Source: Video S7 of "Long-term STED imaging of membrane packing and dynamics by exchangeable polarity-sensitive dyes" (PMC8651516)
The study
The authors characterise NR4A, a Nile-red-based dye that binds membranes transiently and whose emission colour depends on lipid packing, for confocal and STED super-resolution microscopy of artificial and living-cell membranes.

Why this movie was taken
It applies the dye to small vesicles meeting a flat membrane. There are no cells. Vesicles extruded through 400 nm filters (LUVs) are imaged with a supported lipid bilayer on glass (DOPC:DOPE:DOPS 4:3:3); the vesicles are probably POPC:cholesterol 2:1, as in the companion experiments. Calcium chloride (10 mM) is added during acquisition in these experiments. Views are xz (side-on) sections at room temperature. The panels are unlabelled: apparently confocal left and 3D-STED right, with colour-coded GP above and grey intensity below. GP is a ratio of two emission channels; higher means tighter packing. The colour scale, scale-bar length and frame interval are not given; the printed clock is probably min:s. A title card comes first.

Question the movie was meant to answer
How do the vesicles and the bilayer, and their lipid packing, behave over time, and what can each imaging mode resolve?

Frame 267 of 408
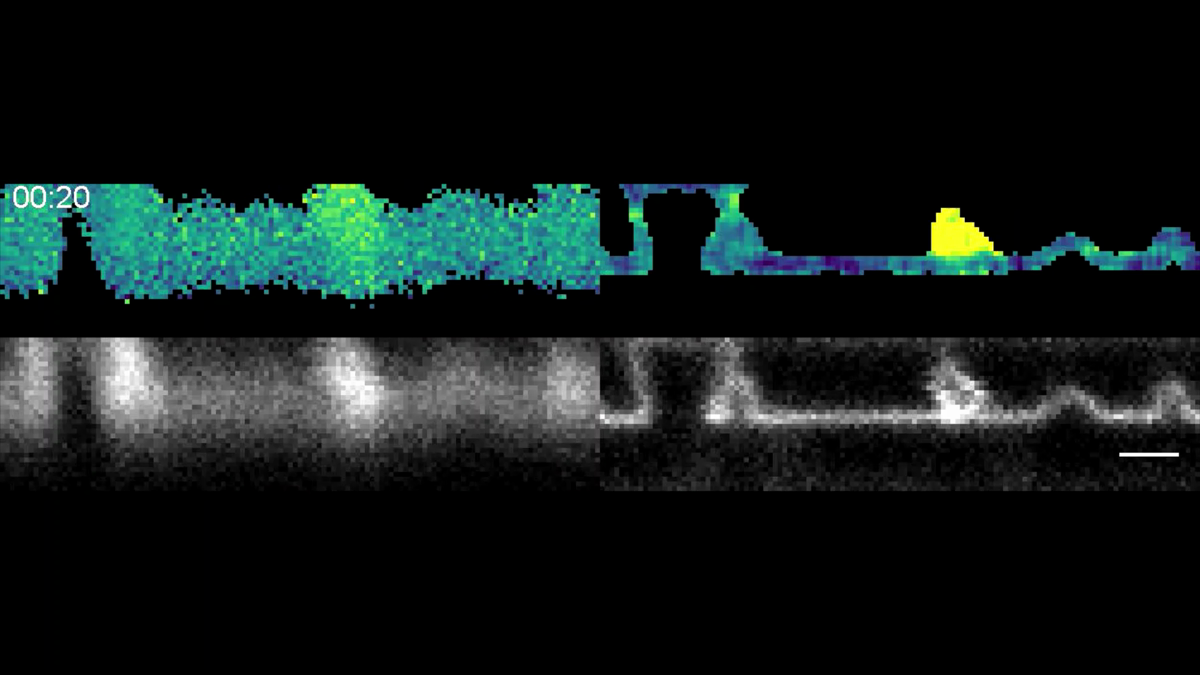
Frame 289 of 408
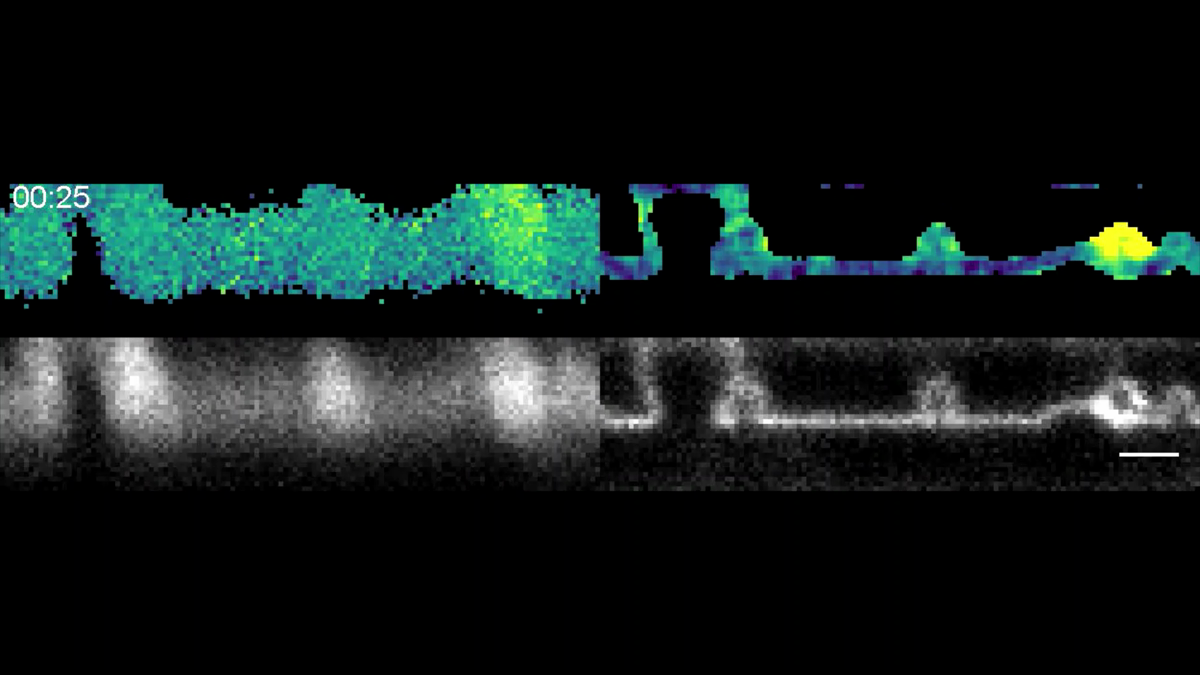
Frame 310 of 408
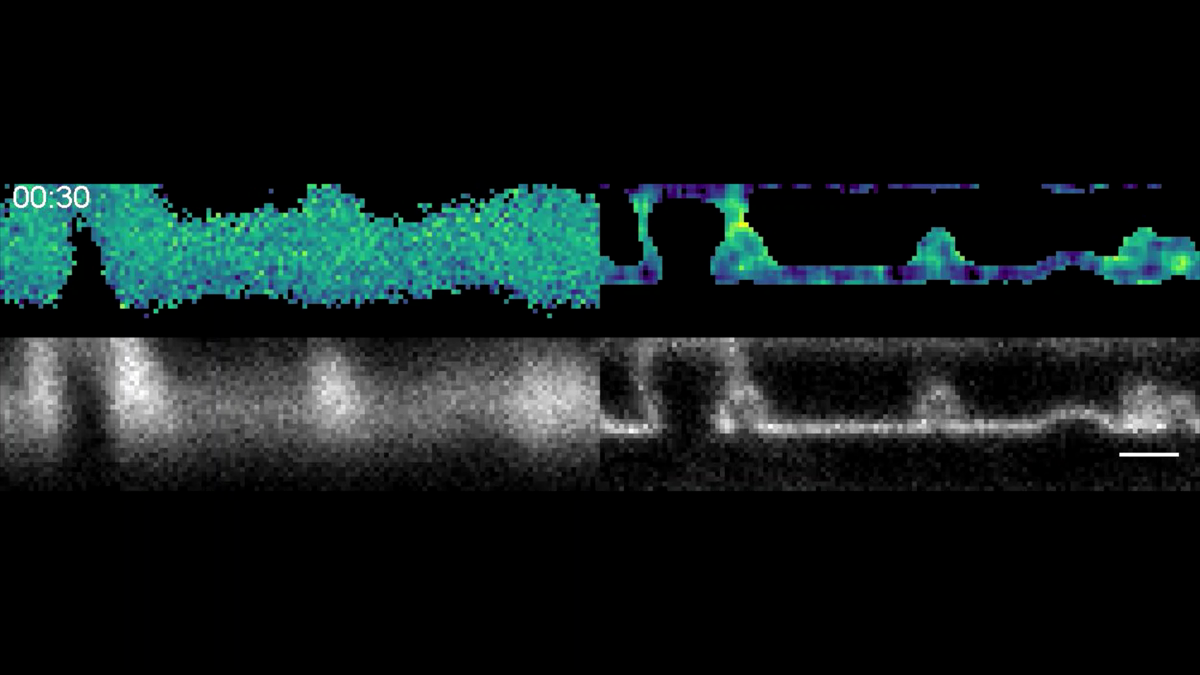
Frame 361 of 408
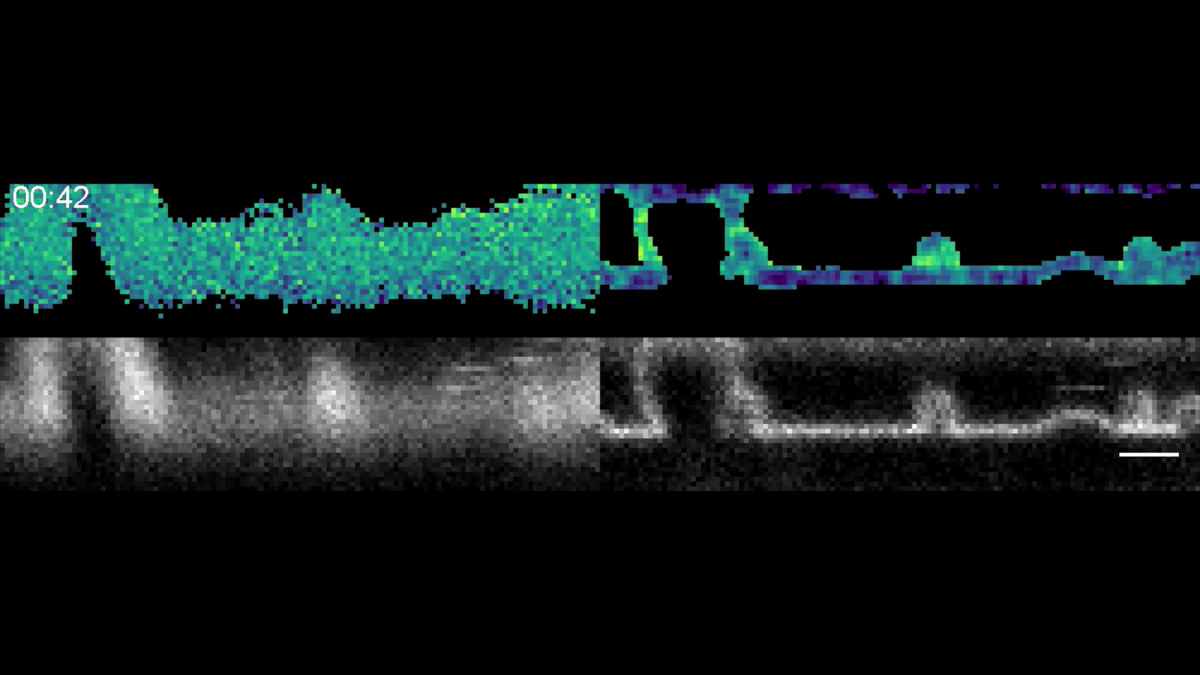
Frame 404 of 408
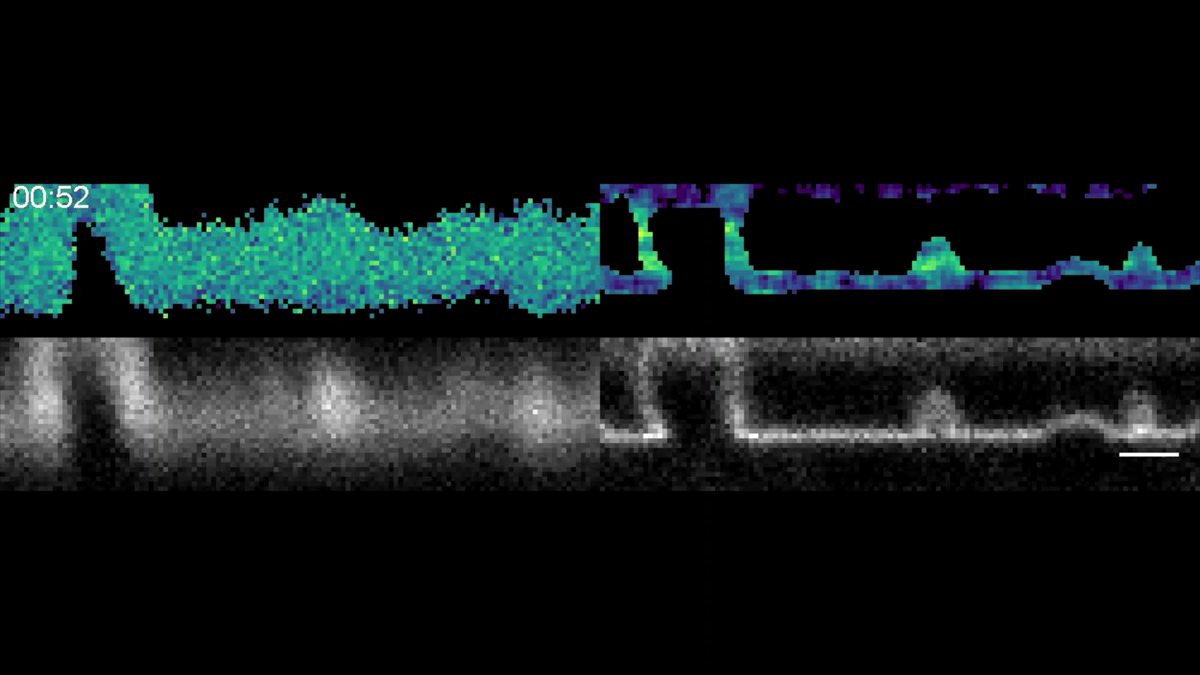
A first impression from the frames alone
Lipid mixing without collapse: a vesicle loses its high GP within 1-2 s but stands as a fixed dome for about 30 s. Seen: the vesicle has very high GP at 00:20 and GP close to that of the compartment walls by 00:22, then keeps its height and lateral position to 00:52. The strip beneath it is nearly as bright as the bilayer until 00:25 and then about 30% dimmer (earlier measurement in the notes). Known: if lipids are connected, diffusion mixes them quickly over a few hundred nanometres, whereas shape relaxation needs water to escape or the pore to widen. Inference: lipid connection and geometric collapse are separate steps. A fused vesicle's lumen would drain only into the thin water cleft above the glass, so trapped water or a pinned small pore could hold the dome. The dimming could mark hemifusion turning into a pore 4-5 s after mixing.

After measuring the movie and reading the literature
Fused vesicles mix lipids but stay domed
Four of five small vesicles that settled on a flat membrane lost their distinctive lipid packing within about two seconds yet stood as domes for at least 20 seconds, while the proposed separate opening of one vesicle's base 4-5 seconds later is not supported, because that base already darkens as mixing finishes.

What cannot be tested comes first: these movies hold no contents dye, no leaflet-selective signal and no record of y position. Pore opening and trapped water therefore stay inferences.

The main observation is real. The central vesicle loses its high GP between 00:20 and 00:22, settles at 0.067 (older compartment 0.064, bilayer -0.025), and stands for 30 s, shrinking from 412 to 374 nm. Counting every vesicle that settled, 4 of 5 stood at least 20 s after GP loss. The first sank to half its height in about 2 s and became a low arch, and the left dome vanished after about 33 s. Persistence is common here, but neither universal nor permanent.

The second claim, a pore opening 4-5 s after mixing, is not supported. At 00:24-25 the whole image jumps sideways by 1-1.7 pixels, in STED and confocal alike. Following the dome, the base dims by 16%, not 30%. More tellingly, the centre of the base goes from brighter than its edges (1.23) at 00:21 to darker (0.81) at 00:22, as GP reaches its plateau; flat bilayer gives 1.00 +/- 0.09. The left vesicle does the same in the second its GP falls (1.05 to 0.68), and the right one within 1-2 s, less clearly.

Some measurements go against me. The notch deepens after 00:26 (p = 0.0009). The base/body ratio shows no step by change-point (p = 0.31), but that test is weak, and a fixed split gives a 9% drop (p = 0.031). The arch and flat bilayer do not dim at the jump, so re-slicing is only a possible cause. In mmc6 a GUV loses GP by 01:38 yet keeps a closed base until 02:02-02:06, so a hemifused stage occurs in this system.

In the companion movies, one vesicle in mmc7 and one of two GUVs in mmc6 remain arches after losing GP, the latter for over 14 min with no base membrane. The other GUV never lost GP and disappeared.

The source paper already reports the core: lipid exchange within two frames, hemifusion before fusion in GUVs, and this vesicle's GP trace with its dome still standing (Fig. 5, Fig. S5). PMC8071798, the nearest other paper opened, describes lipid mixing into vesicles that keep a 3D shape. What is left is the timing of the base notch in two clear vesicles and a small count, so interest is low.

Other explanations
1. Late pore (first reader: hemifusion to pore 4-5 s after mixing). For: base/flat step at 00:26 (p = 0.002), deeper notch (p = 0.0009), 9% base/body drop on a fixed split (p = 0.031), and a true delay in the GUV. Against: the notch exists at 00:22; the field jumps at 00:25; the body dims too; left vesicle shows notch and GP loss in the same second. About 15%.
2. Re-slicing by the jump as the cause of the extra dimming. For: coincidence; left compartment wall also dims, about 160 to 130. Against: that wall was already dimming at 00:24, and arch and flat bilayer do not dim; y cannot be measured. About 40% for the dimming; slow shrinkage about 30%.
3. Long-lived hemifusion with a wide diaphragm. For: only outer leaflets are dyed; GUV delay. Against: in the GUV the hemifused base stays visible until it opens, unlike the LUV base. About 25%.
4. Dye exchange without lipid mixing. Against: GP plateaus at the fused-compartment value and the base changes with it. About 5%.

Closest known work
PMC8651516 (source; passages, Fig. 5 and Fig. S5 opened): same vesicle, same GP trace, dome visible; no comment on persistence, no base measurement.
PMC8071798 (nearest other paper; passages opened): vesicles on pore-spanning membranes mix lipids while keeping a stable or unstable 3D structure; unstable intermediates last 6.7 s on average, and content release led the authors to prefer a pore that opens and closes over stable hemifusion. Same: lipid mixing separate from collapse. Differs: SNARE proteins, water below the membrane, shape inferred from quenching.
PMC4499801 (passages opened): 38% (pore rims) and 44% (free-standing) of fusing vesicles stay in an intermediate state after lipid mixing; inferred from two-colour traces.
PMC5013665 (abstract opening only): omega-profile merging in cells, driven by actin tension.
Left as new: side-on timing of the base notch against GP loss in two clear LUVs, and a count of dome persistence on glass.

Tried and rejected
Fixed-box base trace: misled by the field jump. Base/body ratio as proof of no selective dimming: withdrawn, the test has power 0.31 for a 10% step and a fixed split gives p = 0.031. 'All fused vesicles behave alike': withdrawn after counting. Arch and flat bilayer as jump controls: no dimming; left wall dims, but begins before the jump. Frame 00:41 excluded (a vesicle lands beside the dome). Automatic apex tracking in mmc6 is valid only after the arch forms, and sits at the search edge at its first point. Arch shift by correlation is unreliable before 00:20.

